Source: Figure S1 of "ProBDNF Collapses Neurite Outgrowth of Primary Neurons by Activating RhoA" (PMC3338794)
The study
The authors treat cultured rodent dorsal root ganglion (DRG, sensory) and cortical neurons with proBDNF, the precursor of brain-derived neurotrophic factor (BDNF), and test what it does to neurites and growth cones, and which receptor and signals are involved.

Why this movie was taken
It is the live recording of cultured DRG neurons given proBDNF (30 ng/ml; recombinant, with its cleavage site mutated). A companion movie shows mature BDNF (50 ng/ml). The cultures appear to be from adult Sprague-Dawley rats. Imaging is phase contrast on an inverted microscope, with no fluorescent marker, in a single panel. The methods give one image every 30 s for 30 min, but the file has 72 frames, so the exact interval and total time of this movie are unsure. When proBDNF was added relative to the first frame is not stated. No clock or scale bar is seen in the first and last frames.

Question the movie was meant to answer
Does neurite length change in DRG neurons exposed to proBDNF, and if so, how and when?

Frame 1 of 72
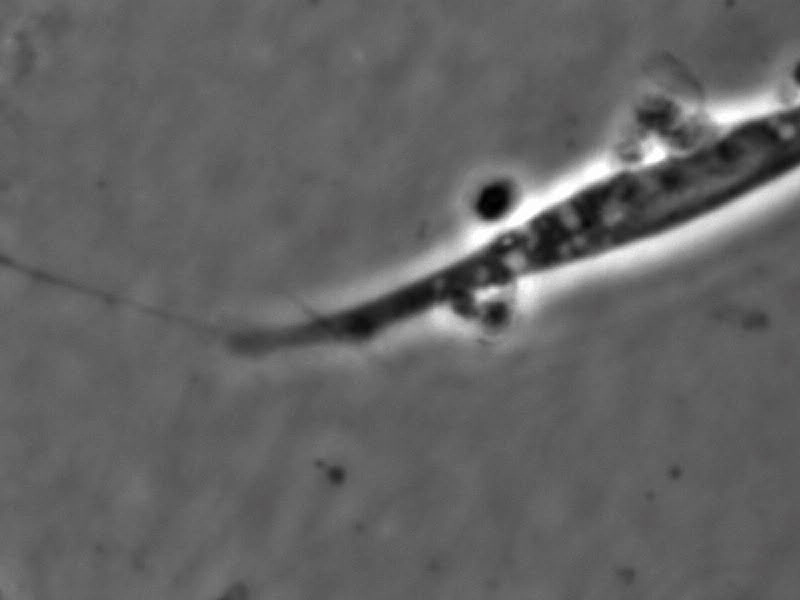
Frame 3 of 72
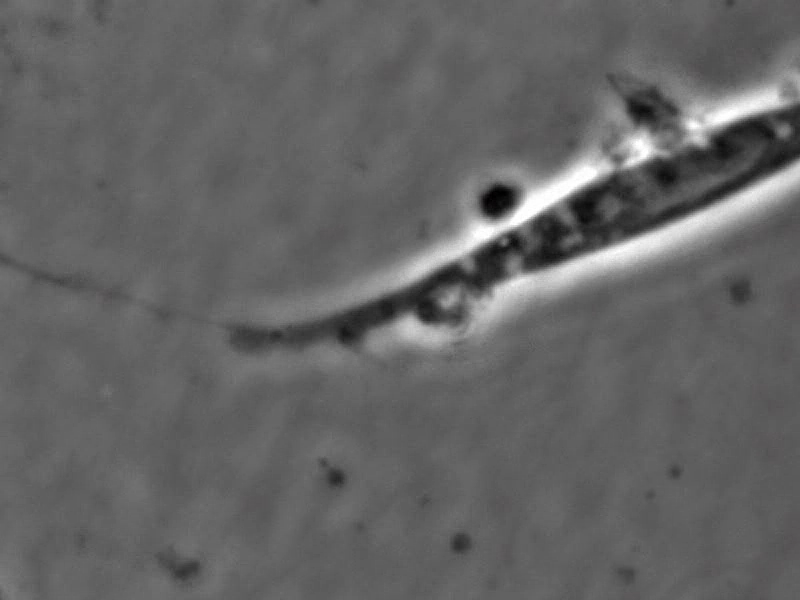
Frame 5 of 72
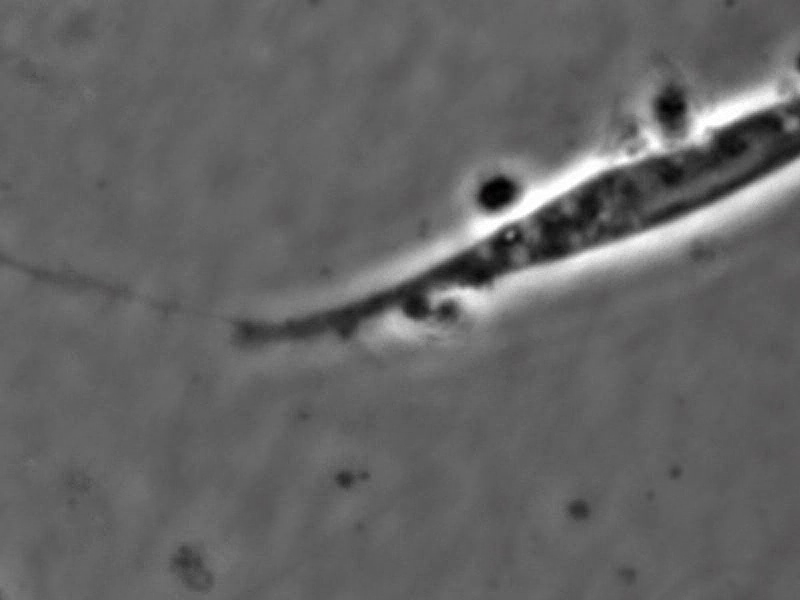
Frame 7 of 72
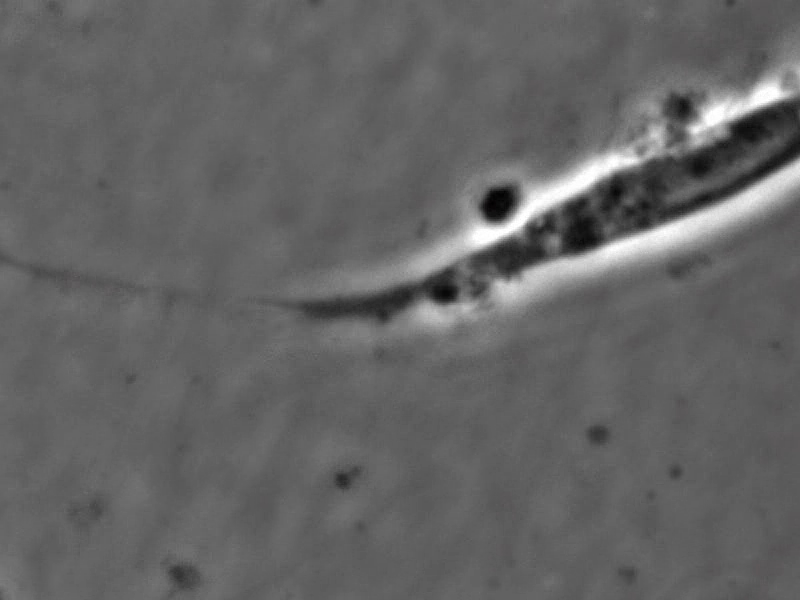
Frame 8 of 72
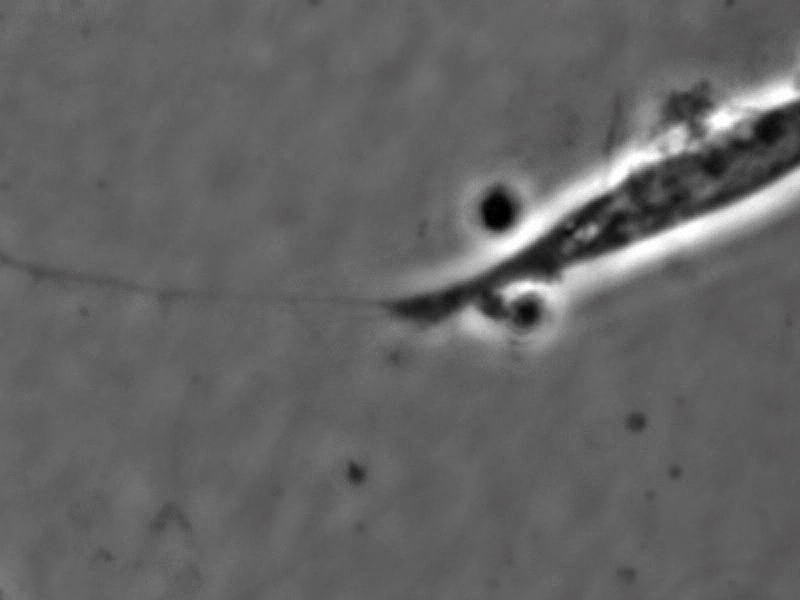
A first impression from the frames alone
The terminal globule pair may be one two-part appendage that was there before retraction and tumbles around the process. Seen: a two-lobed mass sits on the lower flank in frames 1 and 5, before any shortening. Two dark lumps are there at frame 9, and two lie on the opposite flank at frames 11-12. Beads and a curled bulb lie in line with the shaft at 13-16. A pair is back on the lower side by 23 and 27-43, on the upper side by 47-51, and on the lower side again from 54 to the end. Inference: the notes read the later pair as a retraction bulb or blebs made by retraction, with two flips (44-46, 52-54). If the identity holds, the 9-11 crossing is an earlier flip and the pair is a persistent body swivelling on a flexible neck. It could be a trapped cell fragment, adherent debris, or a stable membrane swelling dragged to the tip as the process shortened past it. Known: true blebs usually grow and retract at one site and need not return as a matching pair. The weak link is frames 13-21, where the pair cannot be followed as two bodies.

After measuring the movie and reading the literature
Lumps at shrinking nerve tip were there beforehand
In one movie, the pair of round lumps that ends up at the tip of a shrinking nerve fibre was already on its side before it began to shorten, and it seems to swing on a hinge, so it is more likely an attached hitchhiker than a bulb made by the shrinking.

The decisive test, whether the lumps share membrane and cytoplasm with the neurite, cannot be run: there is no dye, no z-stack and no untreated movie. What follows concerns one body on one neurite.

A shrinking sensory neurite in proBDNF ends with two dark lumps at its tip, which a viewer would naturally call a retraction bulb or blebs. The body is already on the lower flank in frames 1-5, while the tip stands still at x = 228-235 px. When shortening starts at about frame 6, the tip comes back and passes it at about frames 13-14. When proBDNF was added is not stated, so 'before shortening' does not mean 'before treatment'.

Two lobes can be assigned in 41 of 58 frames. Their spacing averages 35-44 px in every period, and the axis lies near -9 to +1 degrees on the lower side and +61 to +69 on the upper. The apparent flips thus fit swings of one hinged body. I chose the lobes by eye among detected spots, so the constant spacing is partly selected.

The weak stretch is frames 13-21. Two centres are found at 15-17 and 21; 13-14 are ambiguous and 18-20 show one body, ringed at 19-20 as an end-on or defocused pair could be. After the gap, frames 22 and 23 match frame 8 at 0.84 and 0.90. Chance pairs reach 0.70 in the BDNF movie (160 pairs) and 0.85 in this movie (944 pairs, one at or above 0.84). Frame 23 clears both nulls; frame 22 does not quite. Upper-side frames match no better than chance, so their identity rests on continuity.

The BDNF movie gives a contrast. Its blebs are many, small and transient. Its one attached clump moves over the shaft and returns, so such motion needs neither proBDNF nor retraction in that single case.

Adherent debris or a cell fragment is the likeliest identity (about 0.65): loose particles drift in both movies, and the culture is triturated ganglion on poly-D-lysine. A stalked swelling of the neurite (about 0.2) stays open, since the free lobe grows from about 30 to 37-40 px late on while a loose bead stays at 39-40 px.

The paper does not discuss the body, but Fig. 1A shows it in all four panels. The beaded tip at '20 min', matching frame 13, probably includes it. The panel times do not fit a uniform frame interval. The retraction is real. Surface particles carried by cells are known, so this is an ordinary effect and a caution for reading the figure.

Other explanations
1. Stable swelling or stalked bulb of the neurite itself (about 0.2). For: late enlargement, firm attachment. Against: large swings between single frames, dark haloed look unlike the shaft, attached clump in S2. Not excluded.
2. Retraction bulb or new blebs made by shortening, or the first body lost at 13-20 and replaced (about 0.12 together). For: 18-20 unresolved; terminal only from about 14. Against: body at frame 1; position and patch match at 22-23; no inflation of a new pair seen; blebs in S2 are many, small and transient.
3. Artefact, splice or drift (under 0.03). Against: drift values. Frame spacing may be uneven.

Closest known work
Nearest opened: PMC5299216 (passages): beads bound to the lamellipodial surface are carried rearward with actin flow. Same: a surface-bound object carried by the cell. Differs: placed beads on fibroblasts, no hinge, no tip passage. What is left as new is only this instance, and the caution for reading Fig. 1A.
PMC8960877 (passages): beads on filopodia report rotation of the actin shaft. Differs: thin filopodia, driven twist; here no evidence of drive.
PMC5641356 (passages): S1P retraction of adult DRG neurites via RhoA/ROCK, phase contrast. Differs: no attached body in the passages read.
PMC10329692 (passages): neurite retraction with blebbing under ethanol stress. Differs: true blebs.
PMC3705140 (not opened, abstract only): modes of growth cone collapse.
Eight searches showed no report of this body.

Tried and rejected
- Patch match as sole proof of identity: in-movie chance pairs reach 0.85 and upper-side frames fall in the null.
- Constant separation as independent proof: lobes were hand-picked from candidates. Unselected blob pairs under 80 px average 51.8 +/- 16.6 px, but this does not remove the selection.
- Lobe size order as an identity mark: threshold sizes unsteady; the bead finder landed on the shaft at frame 8.
- Speeds and times: spacing disagrees with Fig. 1A labels.
- A full turn around the shaft: not needed by the angles.

